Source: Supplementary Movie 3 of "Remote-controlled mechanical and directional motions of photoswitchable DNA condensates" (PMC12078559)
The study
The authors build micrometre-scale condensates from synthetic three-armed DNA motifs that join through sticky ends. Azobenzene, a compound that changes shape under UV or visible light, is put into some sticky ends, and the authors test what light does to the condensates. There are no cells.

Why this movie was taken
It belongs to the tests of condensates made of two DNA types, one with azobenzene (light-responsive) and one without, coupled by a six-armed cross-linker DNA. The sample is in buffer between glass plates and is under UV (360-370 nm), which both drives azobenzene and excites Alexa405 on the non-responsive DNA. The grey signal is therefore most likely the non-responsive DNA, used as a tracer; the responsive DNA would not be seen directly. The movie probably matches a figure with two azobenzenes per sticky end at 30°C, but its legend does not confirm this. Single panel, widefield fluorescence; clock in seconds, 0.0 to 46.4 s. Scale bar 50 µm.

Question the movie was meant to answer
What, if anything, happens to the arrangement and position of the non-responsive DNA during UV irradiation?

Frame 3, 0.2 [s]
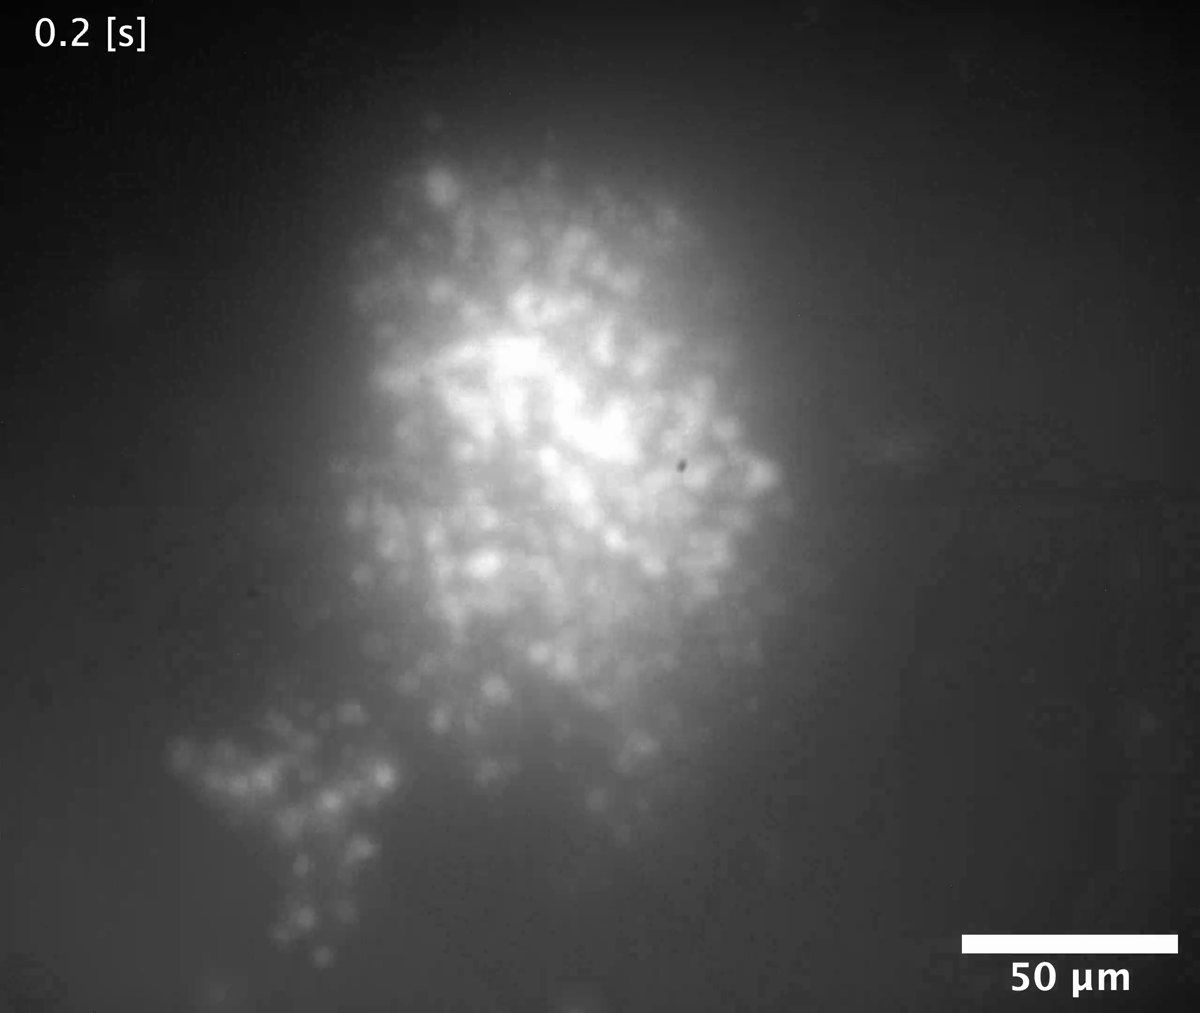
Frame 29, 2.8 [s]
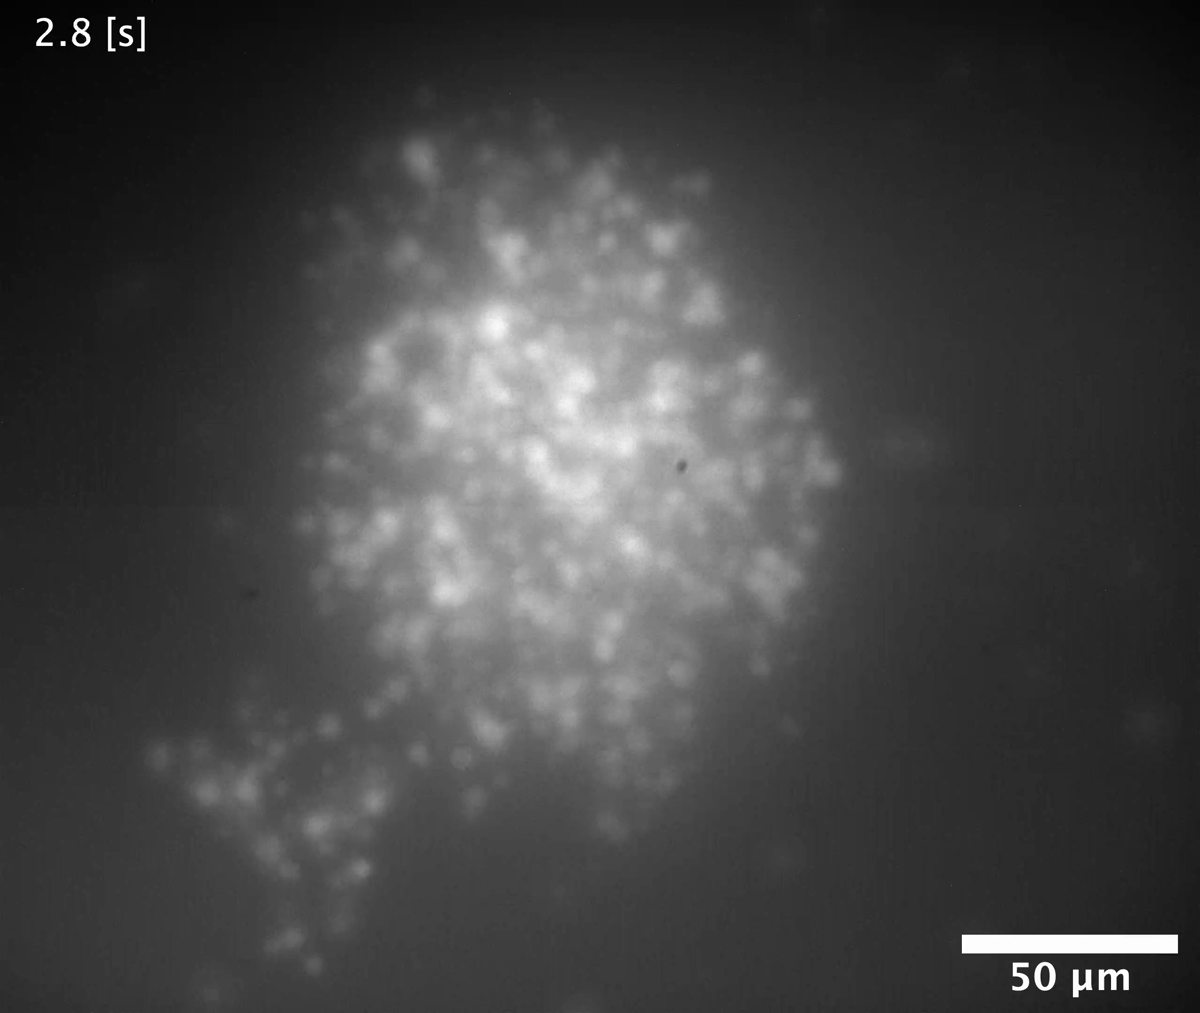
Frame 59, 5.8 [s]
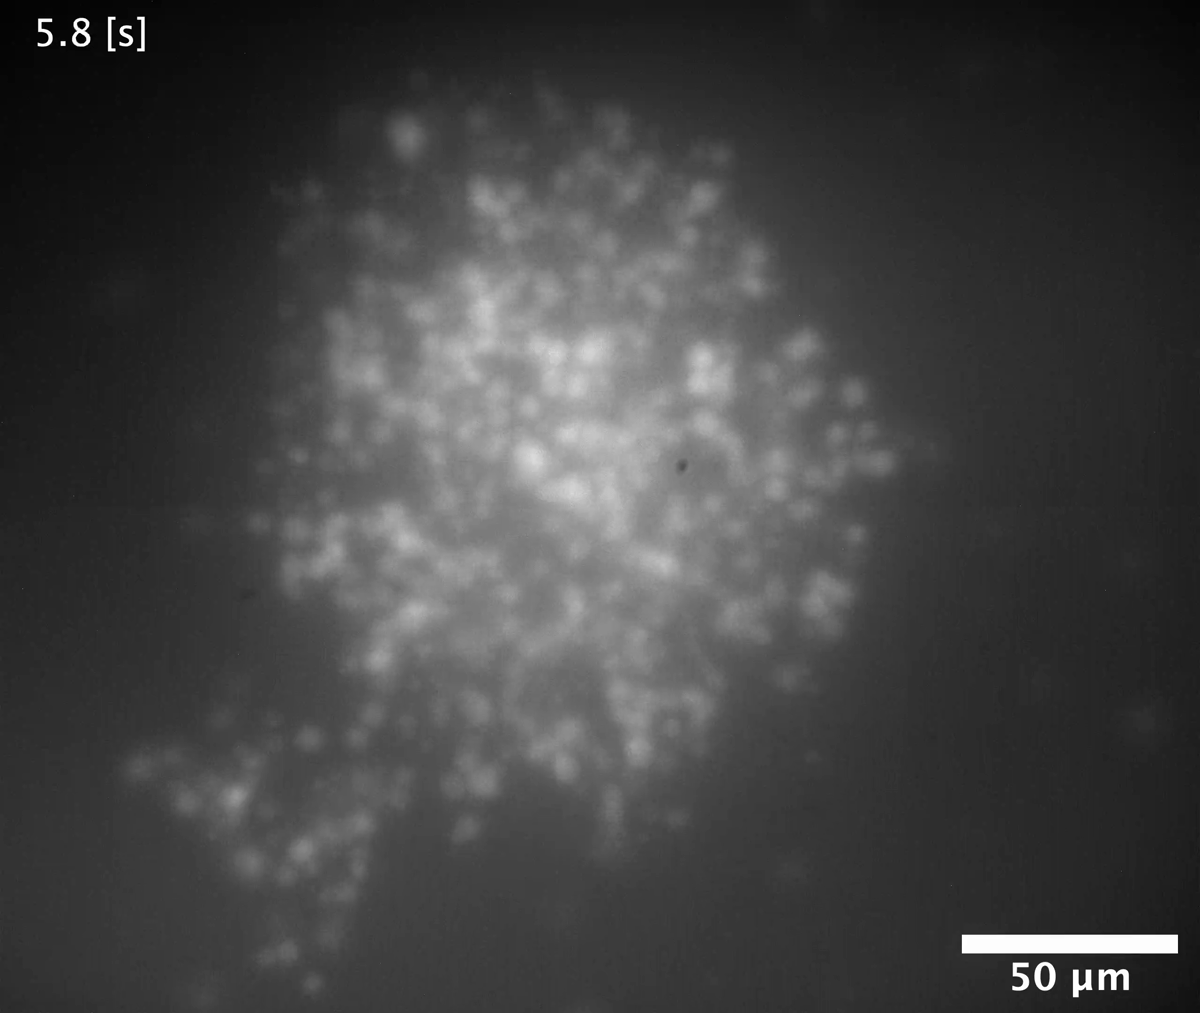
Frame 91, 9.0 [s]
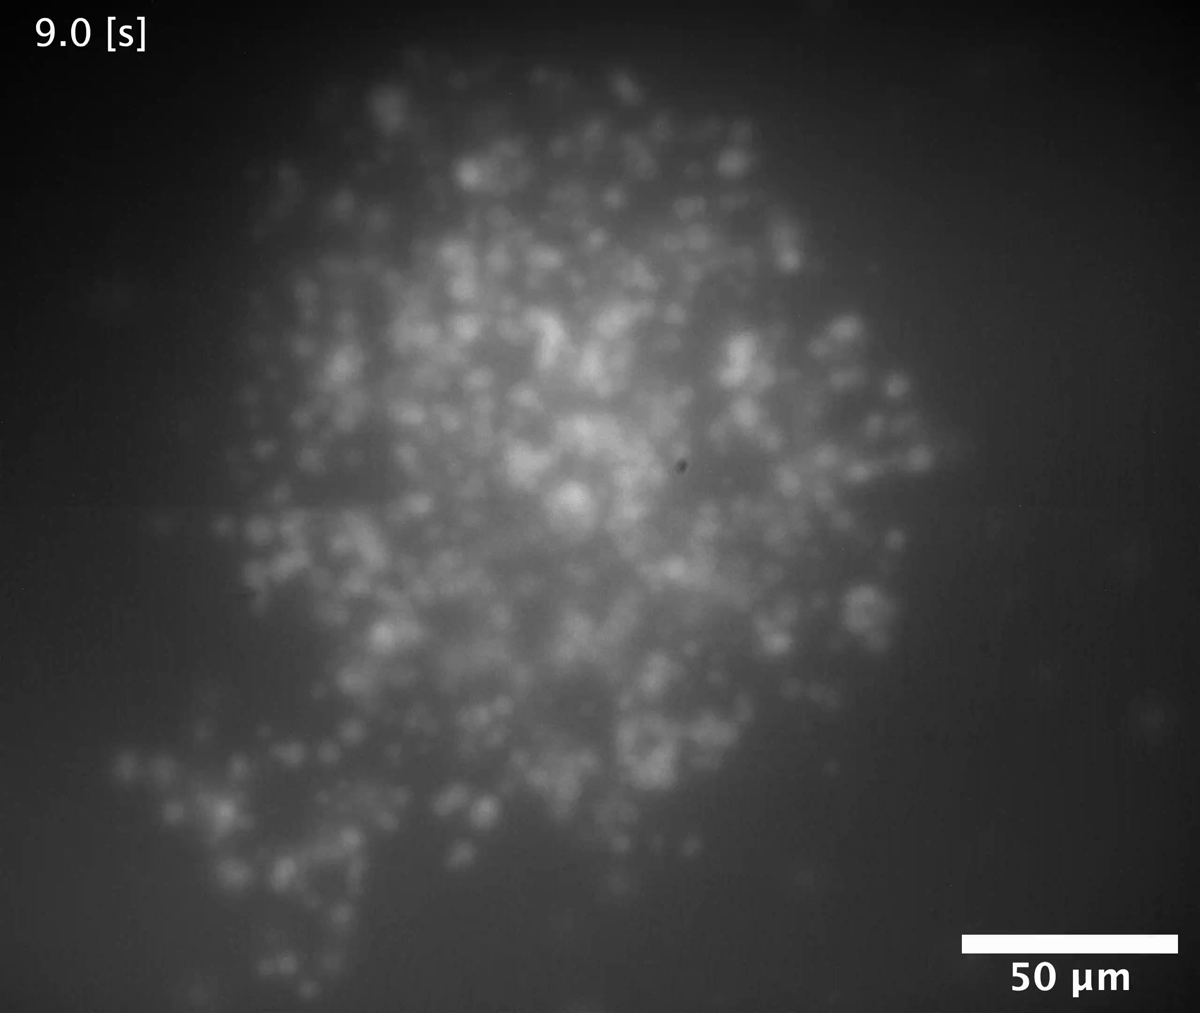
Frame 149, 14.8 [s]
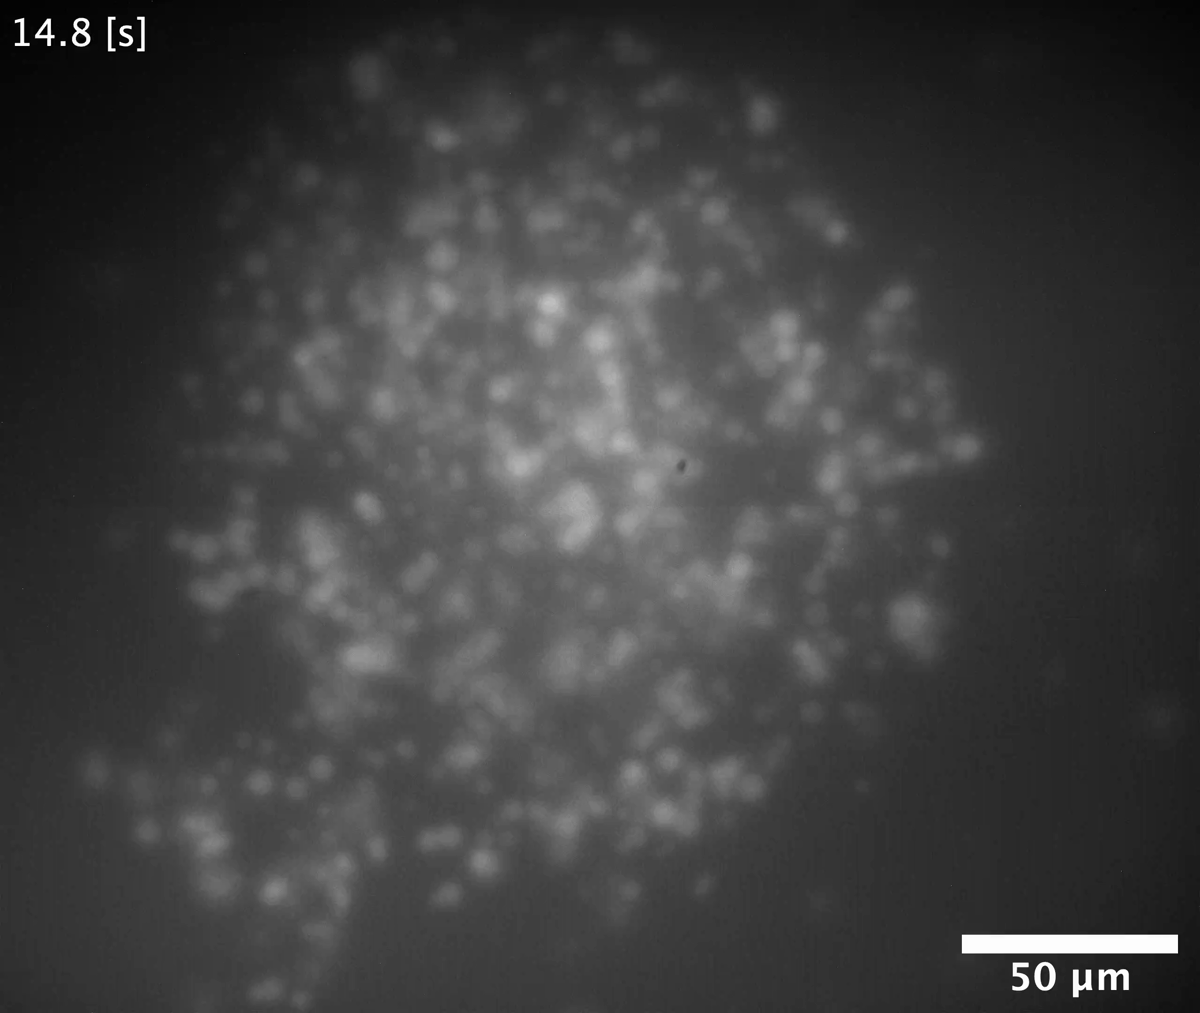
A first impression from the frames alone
The centre stretches proportionally more than the rim, which neither outside-in swelling nor simple self-similar thinning predicts. Seen (notes' measurements): about 9% against 2% per second near 4 s, and 1.2% against 0.4% near 31 s. Mid-flank groups travel as far as the edge beyond them. Known: a gel limited by solvent uptake usually swells first at its surface, and a self-similar thinning mound has average radial velocity proportional to radius, so its strain would be uniform. Inference: something extra restrains the rim or drives the core. Candidates are adhesion of the rim to the glass, a less loosened rim, release of stored compression in the core, or clumps stacked in depth being laid out sideways.

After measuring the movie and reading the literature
Centre of spreading DNA pile stretches faster than rim
When UV light loosens this pile of DNA clumps, the middle pulls apart faster, in proportion to its size, than the rim, but this was clear in only 1 of the 3 spreading samples measured: one other stretched almost evenly and one stretched at its rim first.

In this movie the middle of a UV-loosened pile of DNA clumps stretches faster, relative to its size, than the rim. That is clear in 1 of 3 spreading movies, so it is a property of this sample and not a rule. The cause is untested: clump heights and the dissolving DNA are not imaged.

I tracked inert clumps through the distinct images (about every second frame is a duplicate) and fitted local stretching. The core exceeds the rim median in 8 of 8 windows: 8.6±0.7 against 2.8 %/s at 3 s, 4.6±0.5 against 1.2 at 9 s, 1.7±0.3 against -0.2 at 30 s. At 15 s the two cannot be separated. Outward speed climbs to about 50-65 µm early on and then levels off or falls, growing as about the 0.3-0.6 power of radius. Artificially uniform stretching gave a flat profile with the same tracker. Against this, the innermost bins at 9 and 15 s, with few clumps, are slow, and early rim sectors scatter widely.

The reader's logic is half right: neither surface-first swelling nor self-similar thinning fits this movie. But Movie 6, a compact round condensate, is near uniform, with 1 of 3 usable windows core-leaning. Movie 5, broad and with large inert domains, is rim-first in 5 of 5 windows. That also argues against centre-weighted UV.

My preferred reading (about 45%, inferred) is that starting arrangement decides: thick graded material drives flow, and a thin skirt is carried. The thin arm moves yet hardly stretches, which drag on the glass would also give. Speed follows tracer brightness gradient weakly in the first 3 of 8 windows (best R² 0.38) and fails in the other 5. Depth unstacking may contribute early, since the core dims less than tracks predict, but simulated haze covers much of that gap, neighbour sliding is partly strain, sharpness is a poor depth guide, and the dimming gap disappears later.

The paper shows the spread, tracks clumps and attributes motion to a gradient of dissolved DNA; in the figures I viewed mobility is not plotted against radius. A mid-radius speed maximum is known for UV-driven azobenzene surfactant flow (PMC5093767). What is left as new is a real but unplotted strain pattern in one DNA sample and its absence or reversal in two others.

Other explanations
1. Drag or adhesion of the rim on the glass (about 25%; overlaps with the best explanation). For: rim and arm strain little, and some early rim bins are nearly static. Against: most of the rim moves at 2-4 µm/s early; Movie 5's rim is not held back, though it is a different sample. Untested: no passivated-glass comparison.
2. Clumps stacked in depth being laid out sideways (about 20% as main cause). For: core count stays at 37 from 0.7 to 4.7 s while tracks predict dilution to 0.48, and core brightness falls only to 0.64-0.74. Against: simulated fixed haze alone gives 0.53-0.68; counts are limited by overlap; from 14.7 s brightness falls as fast as predicted or faster at background 60 (0.77 against 0.83). Neighbour velocity differences of 0.6-1.9 µm/s exceed the 0.42-0.45 of the control, but the control was stretched at only 6 %/s, so much of the early core excess may be the larger strain itself. Sharper clumps are slightly slower in 2 of 7 windows (rho -0.25, p 0.017; -0.17, p 0.042; uncorrected), not in the other 5.
3. Stronger UV at the field centre (about 5%). For: the field is vignetted. Against: Movie 5, same imaging setup, strains rim-first. UV dose was not mapped.
4. Release of stored compression in the core (about 5%). No direct test; contrast lasting to 30 s makes a brief recoil less natural.
5. Tracking or flow-centre artefact (below 2%). Controls in checks speak against it.
6. Outside-in swelling: not seen in Movie 3, where the core leads from the first usable window; it does resemble Movie 5.

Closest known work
Nearest opened: PMC5093767 (passages read). Focused UV on an azobenzene surfactant expels particles along a surface; average speed peaks in the 30-60 µm ring and is expected to fall further out. Same: UV-driven outward flow with a mid-radius maximum. Different: surfactant, laser spot, beads on glass, no dissolving condensate.
PMC12078559 (source, opened): same movie and outward spread; mobility per particle, no radial profile found.
PMC11285874 (opened, passages): spreading cell aggregates that feed a spreading layer, with in-plane divergence measured. Same: apparent in-plane strain fed from a stacked core. Different: living cells, far slower.
PMC11082165 and PMC10907372 (not opened; search abstracts only): protein droplets swimming in gradients; timed DNA condensation.
Left as new: the core-against-rim strain measurement in one light-dissolved DNA condensate, and its absence or reversal in two others.

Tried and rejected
Uniform expansion: exponents 0.33-0.59 instead of 1. Speed following the gradient of log brightness: negative R² in 8 of 8 windows. Speed following the brightness gradient: weak in 3 windows, negative in 5. Blob sharpness as depth: significant in 2 of 7 windows, weak. Brightness and count balance as proof of unstacking: simulated haze covers much of the gap, and the gap is gone after 14.7 s. Neighbour sliding as proof of depth shear: control strain was lower than core strain. Free flow centre wandered between windows, so a fixed centre and local fits were used. Earliest Movie 6 windows had too few tracks or an error of ±12 %/s.

